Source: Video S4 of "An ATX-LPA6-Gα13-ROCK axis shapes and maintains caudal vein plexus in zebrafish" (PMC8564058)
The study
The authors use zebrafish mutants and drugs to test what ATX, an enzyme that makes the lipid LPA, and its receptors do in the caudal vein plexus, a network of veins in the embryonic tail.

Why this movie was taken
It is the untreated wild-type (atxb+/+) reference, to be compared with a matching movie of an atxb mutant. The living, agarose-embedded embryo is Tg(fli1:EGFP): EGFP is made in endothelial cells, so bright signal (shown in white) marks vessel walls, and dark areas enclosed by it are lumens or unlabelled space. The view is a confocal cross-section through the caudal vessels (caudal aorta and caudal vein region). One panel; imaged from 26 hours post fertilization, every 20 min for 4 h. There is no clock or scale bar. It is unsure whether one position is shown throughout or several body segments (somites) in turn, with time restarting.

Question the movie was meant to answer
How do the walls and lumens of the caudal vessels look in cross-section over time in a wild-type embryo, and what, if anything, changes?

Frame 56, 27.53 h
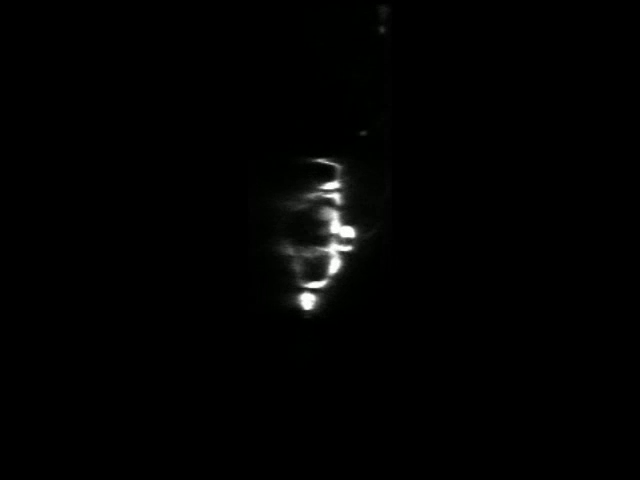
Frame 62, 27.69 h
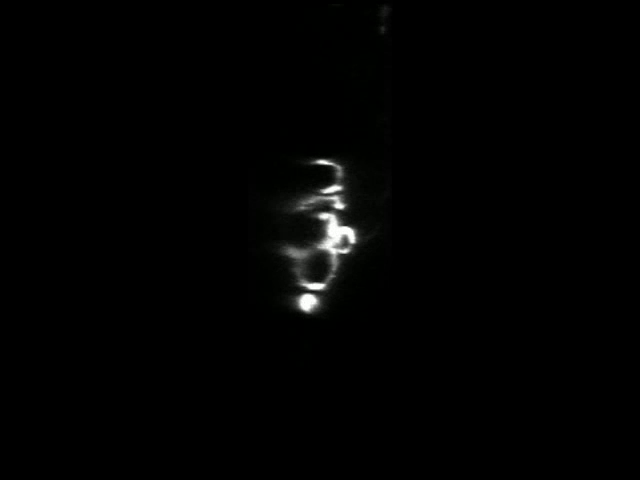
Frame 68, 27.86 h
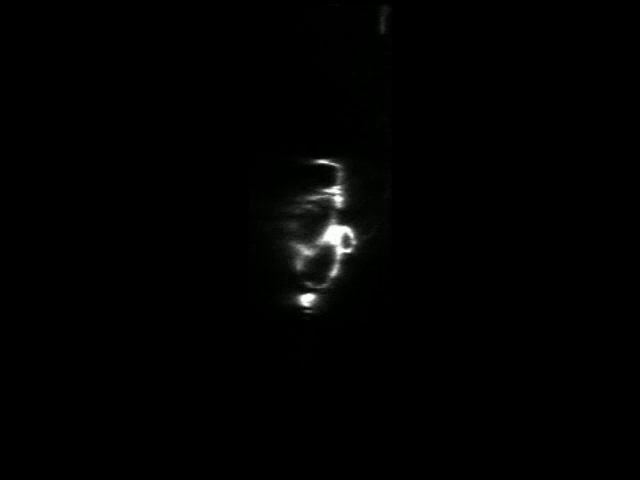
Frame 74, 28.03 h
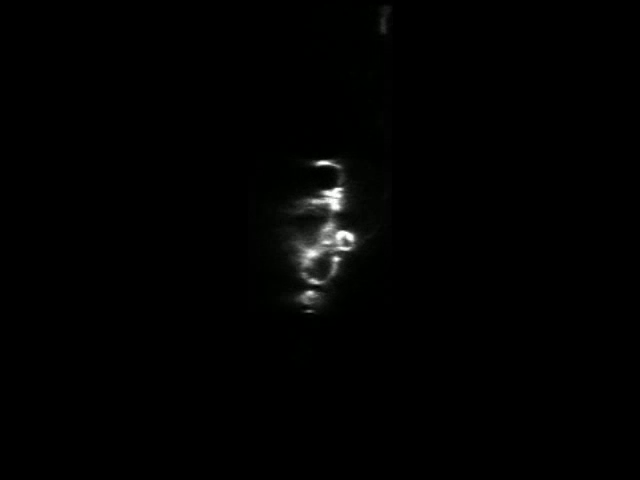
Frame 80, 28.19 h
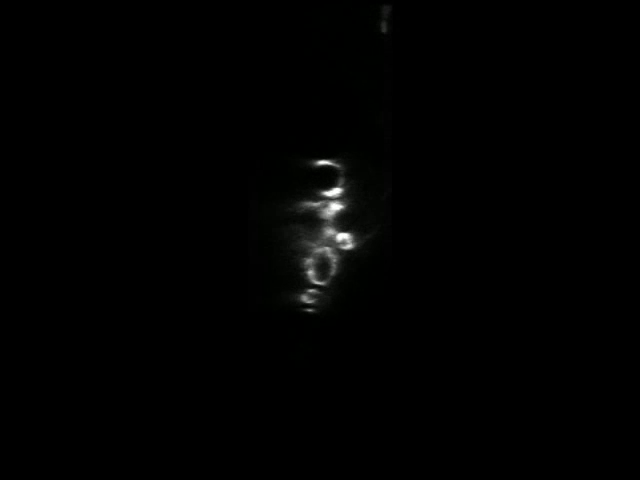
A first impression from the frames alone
The aorta enlarges in a late burst, mainly by its floor moving into venous territory. Frames, estimated by eye from the contact sheets: aortic roof-to-floor distance is almost flat from 26.0 to about 27.5 h, while the walls thin. It then rises by roughly 40-45% between about 27.7 and 28.9 h and levels off. From 27.5 h the roof and the side pocket keep nearly the same spacing, so most of the gain comes from the floor moving ventrally. The upper venous space between aortic floor and pocket loses a comparable height. The notes describe gradual enlargement; this timing suggests two phases, first wall thinning and then ventral expansion. Inference: the aorta takes space from the dorsal vein, and this crowding could help make the upper vein irregular. Onset of flow or pressure is one possible trigger, but flow is not visible.

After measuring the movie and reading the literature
Tail artery widens; late floor-led burst unproven
In one normal zebrafish embryo the main tail artery grew to about 1.7-2.2 times its starting height in the section during the movie, but the claim that it does so in one late burst by pushing down into the vein is not established.

What cannot be settled comes first. No movie here carries a notochord marker, a complete aortic outline, or flow measured with calibre, and the section is one embryo. The cause of the widening is untested.

What is seen: the caudal artery in this section enlarges. Roof-to-floor height rises in 3 of 3 column bands, with a median of 19 px at the start, 34.5 px by 29 h and 36.7 px at the end. The movie contains 25 distinct images although the legend implies 13, so rates carry a possible two-fold clock error.

The first reader's timing is half right. The late gain is there, about 38% between time points 10 and 18, followed by slower growth. But height is already up about 45% by 27.5 h, and a fit allowed a flat start places it before the movie. Against me, this early rise is strong on the right side and small nearer the middle, where walls are thick and tilted.

The lateral wild-type movie cuts both ways. Segments followed between intersegmental vessels widen in 4 of 4 well-traced cases, which makes a sliding section unnecessary. Yet they are nearly flat to about 26.7 h and rise mostly by 27.3-27.7 h, and a cruder trace puts the rise at 27.3-28.7 h. A step-like element is therefore plausible. It may be the same embryo, so it is not a firm second case.

The floor-led claim is weaker. In raw coordinates the floor descends 12 px after time point 10 while the roof hardly moves. A faint line beside the pocket descends about 6 px over the same time, leaving nearly symmetric growth. That line adjoins the pocket, so the correction is suggestive only. Earlier, the roof moves more. In the lateral movie the floor descends in 0 of 4 segments, but the whole tail drifts upward.

In 1 of 1 atxb mutant section the vein stays sac-like, the aortic floor holds level from time point 7, and final height is 24 px. Poor flow or an unyielding vein would both fit; level and embryo are unmatched.

The source paper uses this movie for vein subdivision; Figure 2B displays the artery without measuring its calibre. The nearest paper opened describes aortic lumen expansion during plexus remodelling at about 34 h; aortic diameter has been measured from 28 h. What remains new is one embryo's early height curve. My judgement: ordinary arterial growth, about 65%; a late burst taking venous territory, about 20% and unproven.

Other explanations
(1) A real late burst with the aortic floor invading venous territory: 20%. For: raw late floor descent of 12 px; plateau then rise in the lateral movie. Against: 8 px/h early growth in the section; about half the descent shared by the faint line; no raw floor descent in 0 of 4 lateral segments (drift not removed).
(2) Section sliding to a wider anterior level: 10%. For: in mmc4 landmarks move about 70 px, more than one somite, and no file states how the movie's section was held. Against: Methods place sections at somite centres, Figure 2B section lines follow the tissue, no intersegmental vessel is seen crossing the section, and landmark-followed segments widen.
(3) Vein constriction draws the aortic floor down: 5%, compatible with 1. For: in the one atxb mutant section the vein stays sac-like, its floor goes down, and from tp7 the aortic floor stays at about 162-166 px. Against: one embryo, level unmatched, altered circulation.

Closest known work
Nearest: PMC10706262 (opened): live imaging of the caudal vein plexus; folds in the caudal dorsal aorta grow 'as the lumen of the DA expands' (about 34 hpf). Same: aortic lumen expansion during plexus remodelling. Differs: later; in the passages read no calibre curve or roof/floor analysis. Left as new: only a 26-30 h height curve from one embryo.
PMC10798624 (opened): dorsal aorta diameter from 28 hpf to 4 dpf, altered by She/Abl signalling. Same quantity; no hourly 26-30 hpf course.
PMC6026200 (opened): plexus from 24 hpf, simulated flow velocity rising by 30 hpf. Differs: flow and vein pillars.
PMC7578835 (opened): artery calibre growth by flow-driven or flow-independent cell enlargement; other arteries and stages.
PMC11392406 (abstract only): aortic diameter falls from 48 to 72 hpf.

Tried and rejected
Threshold-based floor finding jumped to the wrong wall in late frames; replaced by ridge tracking. The venous floor as reference: its ridge changes identity as the vein subdivides. Background light to find the notochord: no usable landmark, only a faint lateral line whose match at tp0-1 is too poor (correlation 0.25) to correct the early phase. Mutant section heights before about tp7 are unreliable because bright walls merge. Tracing in the mutant lateral movie and the last wild-type frame failed in places, so no mutant lateral numbers are used. The roof trace of wild-type segment 2 jumped to an intersegmental vessel; it is excluded from counts.

